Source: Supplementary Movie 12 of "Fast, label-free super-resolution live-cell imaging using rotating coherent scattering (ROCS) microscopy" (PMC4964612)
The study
The authors develop a label-free microscope that illuminates cells on a coverslip with oblique, totally internally reflected 488 nm laser light and records only the scattered light (dark field). Normally the beam circles through 360° during each exposure; they test this on mouse macrophages and helical bacteria.

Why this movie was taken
It belongs to a set of four controls (Movies 9-12) comparing living, untreated and fixed J774 mouse macrophages, each with the rotating beam or with the scan mirror at rest. Movie 12 is listed as a fixed cell lit from one fixed angle. Caption and file order agree, but the frames carry no treatment label, and Movie 10 is the living-cell counterpart, so fixed versus living is not fully certain. There is no dye: grey level is scattered-light intensity, including interference patterns (speckle). Single panel; exposure 50 ms, stated camera rate 20 Hz; the printed clock runs 0.00-5.00 s over 51 frames, about 0.1 s apart. Scale bar 5 µm.

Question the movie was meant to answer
Under one fixed illumination angle, does the speckle pattern change over time or not, and where?

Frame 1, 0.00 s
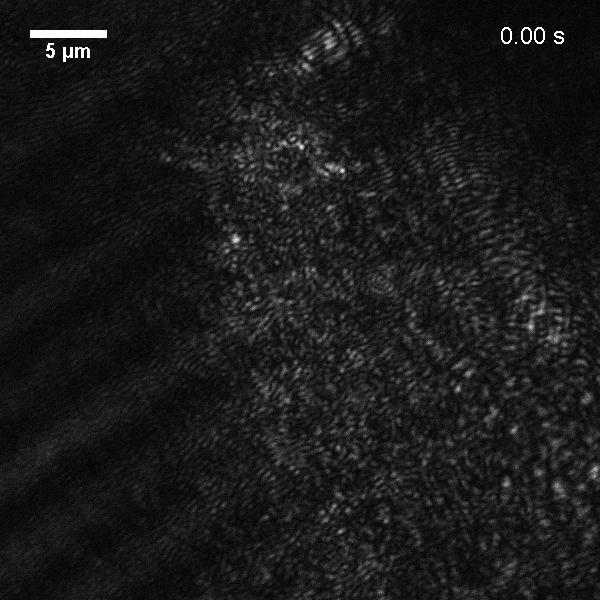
A J774 macrophage lies spread on glass, and the evanescent light reaches mainly its underside: the adherent membrane, the actin cortex behind it, and any granules or vesicles close by. In a living macrophage, actin turnover, myosin contraction, membrane undulation and organelle traffic keep these structures moving, within fractions of a second at the smallest scales. Aldehyde fixation, probably the treatment here, crosslinks proteins and should stop ATP-driven movement, though some membrane proteins can stay mobile after formaldehyde alone (PMC5051640), and loosely held particles may still jiggle thermally.

With the beam at one angle, waves scattered by neighbouring structures interfere, so the dense grain across the cell is speckle and individual grains are not organelles. That makes it a sensitive motion detector: displacing scatterers by a fraction of a wavelength changes the grain. The test is whether this pattern holds for five seconds, and whether any region departs from it.

Only part of this light marks the cell. The companion movie of the same cell in the same position under the rotating beam shows a body about 10 µm wide with filopodia along its edges. The short bright bar and the compact scatterer fall on its opposite edges. The curved fringes beside the cell and the striped patch beyond its tip lie outside it, so they are probably light scattered onward across the glass or in the optics. One frame cannot tell fixed from living; only persistence of the pattern can test that.

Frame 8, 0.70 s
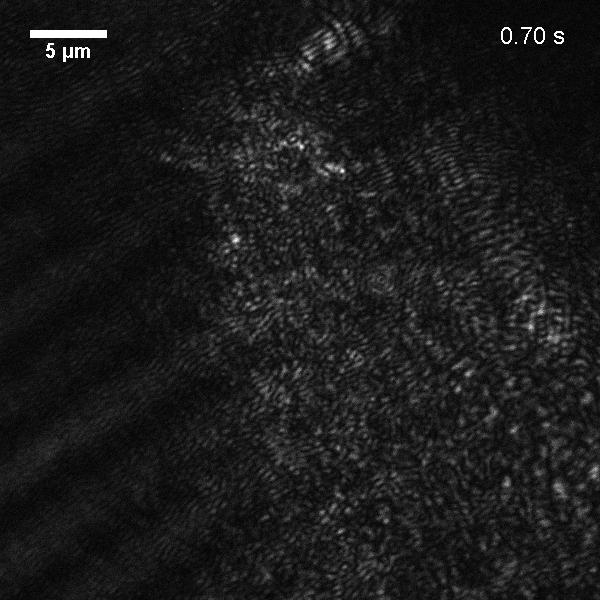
The macrophage's adherent underside holds its arrangement through the first 0.7 s, as expected if crosslinking has locked the cortex and its attached membrane in place. The bar and the compact scatterer on the cell's opposite edges stay put, and the fine grain across the interior can be matched almost completely. No granule travels, and no edge ruffles or retracts.

Small brightness differences among grains are no larger than the noise between neighbouring frames, inside the cell or in the fringed field beside it, so nothing here requires residual jiggling of lipids or particles. Because interference responds to displacements of a small part of a wavelength, such stability means that the scatterers and the illumination were both nearly still. In the living cell filmed the same way, much of the interior grain has already changed after half a second, so this persistence clearly favours a fixed cell.

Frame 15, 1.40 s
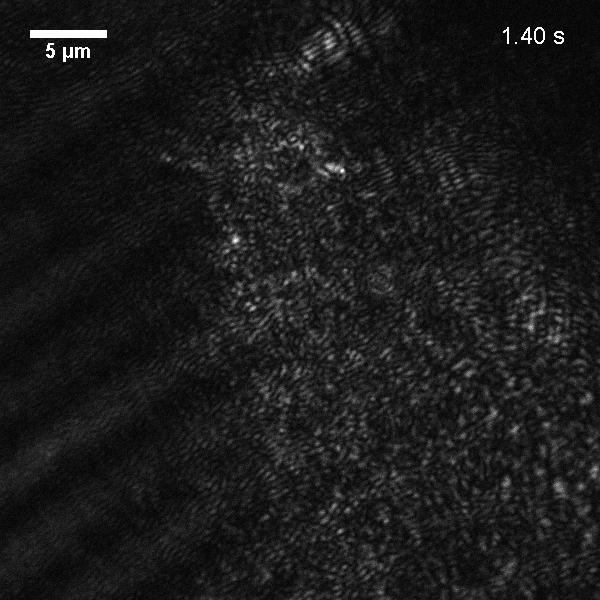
The macrophage's adherent underside still shows no directed movement: the compact scatterer and the bar at its edges keep their places through 1.40 s, and no edge advances or retracts. Structures that hold position this well fit a crosslinked cortex and membrane.

The finer pattern begins to change at about 1.1 s. In the cell some grains are replaced in place, the bar brightens, and a pair of spots near the edge below the compact scatterer stands out; the curved fringes beside the cell start to fade. The stripes over bare glass begin to shift and strengthen at the same moment. Loosely held membrane could not alter the bare glass, so the shared onset points to a small change in beam angle, focus or sample position. An overall change in laser power would scale everything together, which does not happen. Fixation remains the better reading, because the cell itself shows no change of its own.

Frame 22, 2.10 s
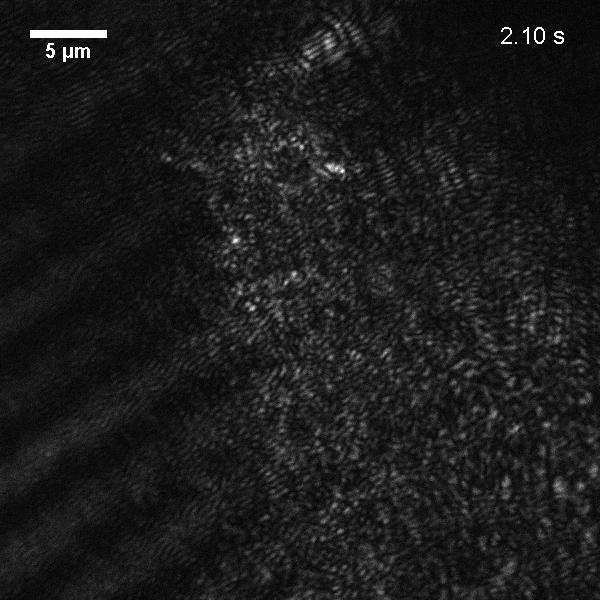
The macrophage's underside stays locked in place through 2.10 s: the compact scatterer and the bar hold their positions, and no granule or edge moves. Over much of the interior, individual grains can still be followed from one 0.1 s step to the next, so relative displacement per step is well below a wavelength.

The pattern changes in stages, with a pause between about 1.6 and 1.9 s and then faster change to 2.10 s. The stages coincide in the cell, in the fringed field beside it and over bare glass. The fringed field loses contrast most, while the bar on the cell edge and some interior spots brighten; a compact spot near the cell's middle emerges from the grain without travelling. Independent jiggling or creep of weakly anchored membrane should not pause and resume everywhere together. A slight drift of beam, focus or stage explains it better, and light scattered far from its source would be especially sensitive to that. No separate cortical remodelling shows above this shared change, so fixation still fits best.

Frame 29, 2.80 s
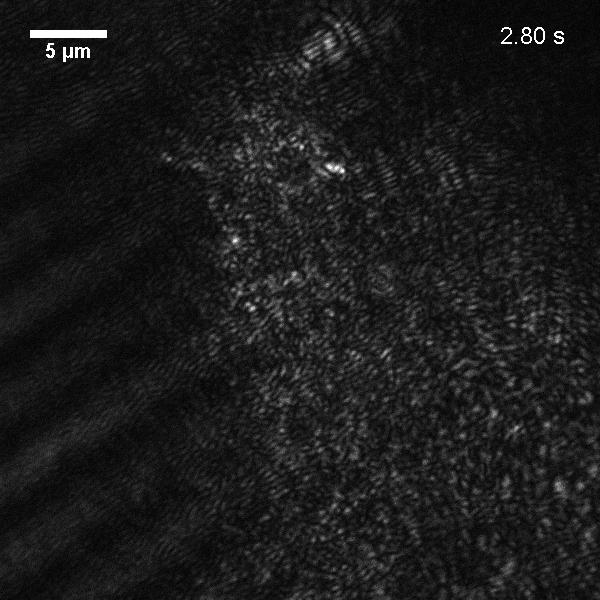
The macrophage's underside ends this interval close to where it began, but its speckle does not stand still in between. The pattern moves on until 2.3 s, partly returns by 2.6 s, then moves forward again to 2.80 s. The cell interior, the fringed field beside it and the bare glass all follow this reversal together. Settling of loose membrane or a cell's own remodelling would hardly run backwards in step with empty glass, so a slight wobble in beam, focus or stage is the more probable cause. The fading of the fringed field follows the same course, dimming and then partly recovering.

Within the cell, the marginal scatterer, the bar and many fine interior grains and short curved streaks stay in place. Because each grain depends on the relative phases of many scatterers, this survival means that most moved relative to one another by well under a wavelength. In the living cell filmed at one angle, much of the interior speckle is scrambled within about a second while its surroundings persist. No such interior activity appears here, which argues for a crosslinked cortex more strongly than still edges do.

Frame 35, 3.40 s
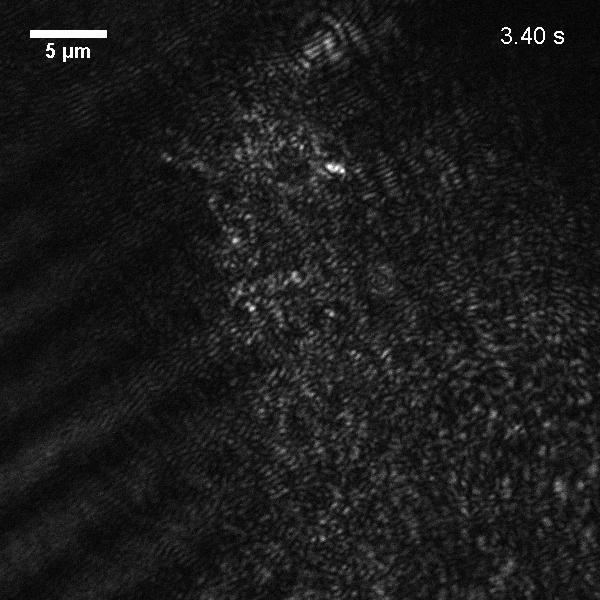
The macrophage's underside still shows no sign of active movement through 3.40 s. The compact marginal scatterer and the bar keep their positions, and many interior grains and short curved streaks can be followed at every step. Most scatterers in the cortex and attached membrane therefore moved little relative to one another per step, as expected of a crosslinked network.

The fastest pattern change so far runs from 2.8 to about 3.1 s and then slows. Again it spans the whole field: the fringed field beside the cell loses most of its remaining contrast, fringes in the patch beyond the tip rearrange in place, and interior grains are replaced, while the bar and the compact spot near the cell's middle brighten and the marginal scatterer dims slightly. The stripes over the glass keep their contrast but also change slightly. This common timing fits a step of drift in illumination, focus or stage, and leaves no change that needs creep of weakly anchored membrane. Fixation remains the better reading.

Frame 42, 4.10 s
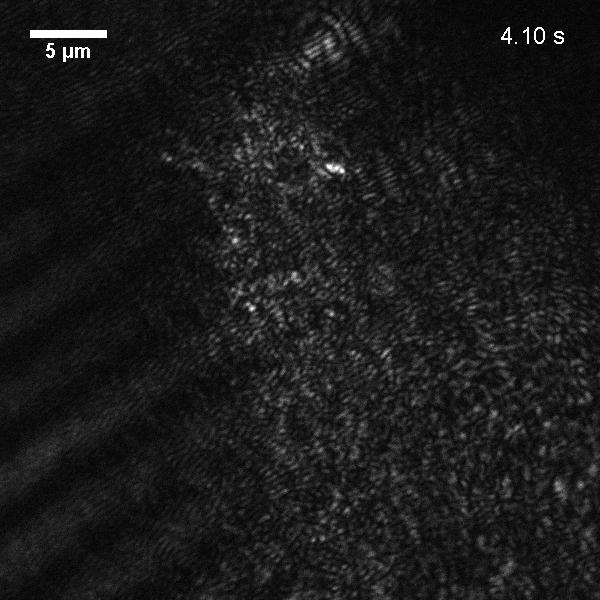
The macrophage's underside remains mechanically quiet through 4.10 s, with the bar and the compact marginal scatterer in place and no granule or edge moving. Within the interior, several bright grains and short streaks persist at the same sites, so the cortex and attached membrane are not being reorganised.

The main event is another partial reversal. The pattern moves slightly further until 3.6 s, then steps back at about 3.7 s towards its earlier form and stays nearly steady. Interior grain, the fringed field beside the cell and the patch beyond its tip all step back together. The compact spot near the cell's middle dims slightly without travelling, and the faint concentric rings also partly regain their earlier pattern. Such rings usually come from an object out of focus, so they need not report the cortex.

A synchronous return is hard to explain by settling of weakly held material, which would move one way and at different rates in different places. It fits a small back-and-forth change in beam angle, focus or stage acting on a static cell, so the fixed reading gains support.

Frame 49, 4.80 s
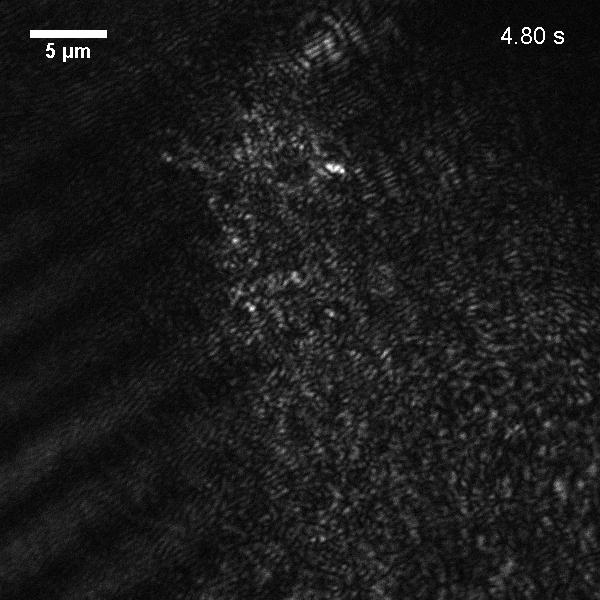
The macrophage's underside is nearly unchanged from 4.10 to about 4.6 s. The bar, the marginal scatterer and many fine interior streaks remain matched, with only small brightness exchanges, and the compact spot near the cell's middle persists. From about 4.7 s the whole pattern begins to shift again, in the cell and in the fringed field beside it alike.

Across nearly five seconds, the main scatterers have kept their positions, yet much of the fine grain has been replaced in stages. No patch of cortex or membrane scrambles its speckle while its surroundings hold, as local actin remodelling or vesicle traffic would make it do and as the interior does in the living cell filmed the same way. Instead, all parts of the field, including bare glass, advance, pause and partly return together. This is what a crosslinked, ATP-independent structure should look like under slightly unsteady illumination, focus or stage. The fixed-cell reading is well supported.

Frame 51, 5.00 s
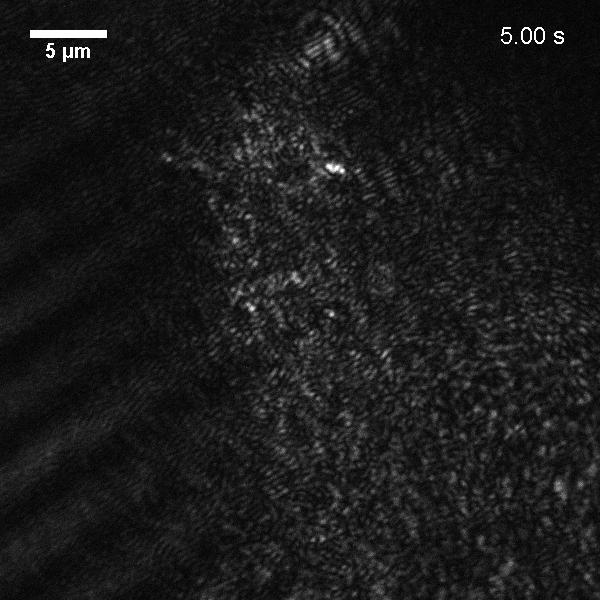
The macrophage does not move or reorganise in the last 0.2 s, and the bar and the spot near the cell's middle keep their places. The shared drift of the pattern continues, however: the compact scatterer at the cell's edge dims noticeably while the middle spot brightens, and grains elsewhere shift in small steps.

The movie's answer is that speckle persists from one frame to the next but not across five seconds. Compared with 0.00 s, much of the fine grain in the cell has been replaced, and still more in the fringed field beside it, though the strong scatterers stay at their sites. The changes run in step across the cell and bare glass and twice partly reverse, so they probably come from slight drift of beam, focus or stage. Motion within the cortex, which should scramble the cell's own grain independently, is not detected. The pattern's change is therefore not evidence of life, and the lack of local activity fits a crosslinked cortex. These frames alone cannot say which part of the instrument drifted.

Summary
The beam at one fixed angle turns scatterers in the macrophage's adherent membrane, cortex and nearby organelles into speckle that responds to displacements well below a wavelength. From 0.00 to 5.00 s the cell neither ruffles nor retracts, and no granule visibly travels. The marginal scatterer and the bar, which lie on opposite cell edges, keep their sites.

The fine pattern nevertheless changes in stages: still until about 1.1 s, then shifting to 1.6 s, from 1.9 to 2.3 s and from 2.8 to 3.1 s, with partial returns at 2.4–2.6 s and 3.7 s, and a new shift from 4.7 s. The cell and even bare glass follow one shared course. Drift of beam, focus or stage therefore explains the change better than settling membrane. The companion movie shows the same cell, in the same position, under the rotating beam, and there it stays practically identical for five seconds. Crosslinking that has stopped ATP-driven movement fits both movies.

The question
Yes, the speckle changes, everywhere, but not because the cell moves. Neighbouring frames match almost fully. Across five seconds, similarity to the first frame (1 means identical) falls to about 0.5–0.7 within the cell and 0.3 in the fringed field beside it. No part of the cell changes faster than its surroundings. In the living cell filmed at one angle, the upper interior falls from about 0.7 after 0.1 s to 0.2 after 1 s, while light beside the cell holds at about 0.8 or more. In this cell's upper interior the same two values are 0.98 and 0.96.

The fixed reading is thus strongly supported. Which part of the instrument drifted is not resolved, and movement too small or too slow to stand out from that drift could be missed.

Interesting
1. The pattern partly runs backwards twice, in step across the cell and weakly over bare glass. This probably reflects a small wobble of the resting beam, focus or stage. Confidence is high that the cause is shared, low in which it is. Beads bound to bare glass, with beam position recorded alongside, would test it.

2. The fringed field and the striped patch beyond the cell's tip lie outside the cell outline seen under the rotating beam, and comparable patterns appear around the living cell. They are probably light scattered onward from the cell or in the optics, so their fading says little about membrane anchoring. Confidence is high that they lie outside the cell, moderate in the source. Filming empty glass, then reversing the beam direction, would distinguish these.

3. The bar brightens, and an edge pair and a middle spot emerge mostly between 1.2 and 3.1 s. The bar matches a bright edge structure near a filopodium in the rotating view and the pair lies close to another, but the middle spot has no clear match. Changing interference probably alters how strongly fixed structures show, rather than vesicles arriving. Confidence is moderate. Stepping the beam through small known angles on this fixed cell should reproduce the change.

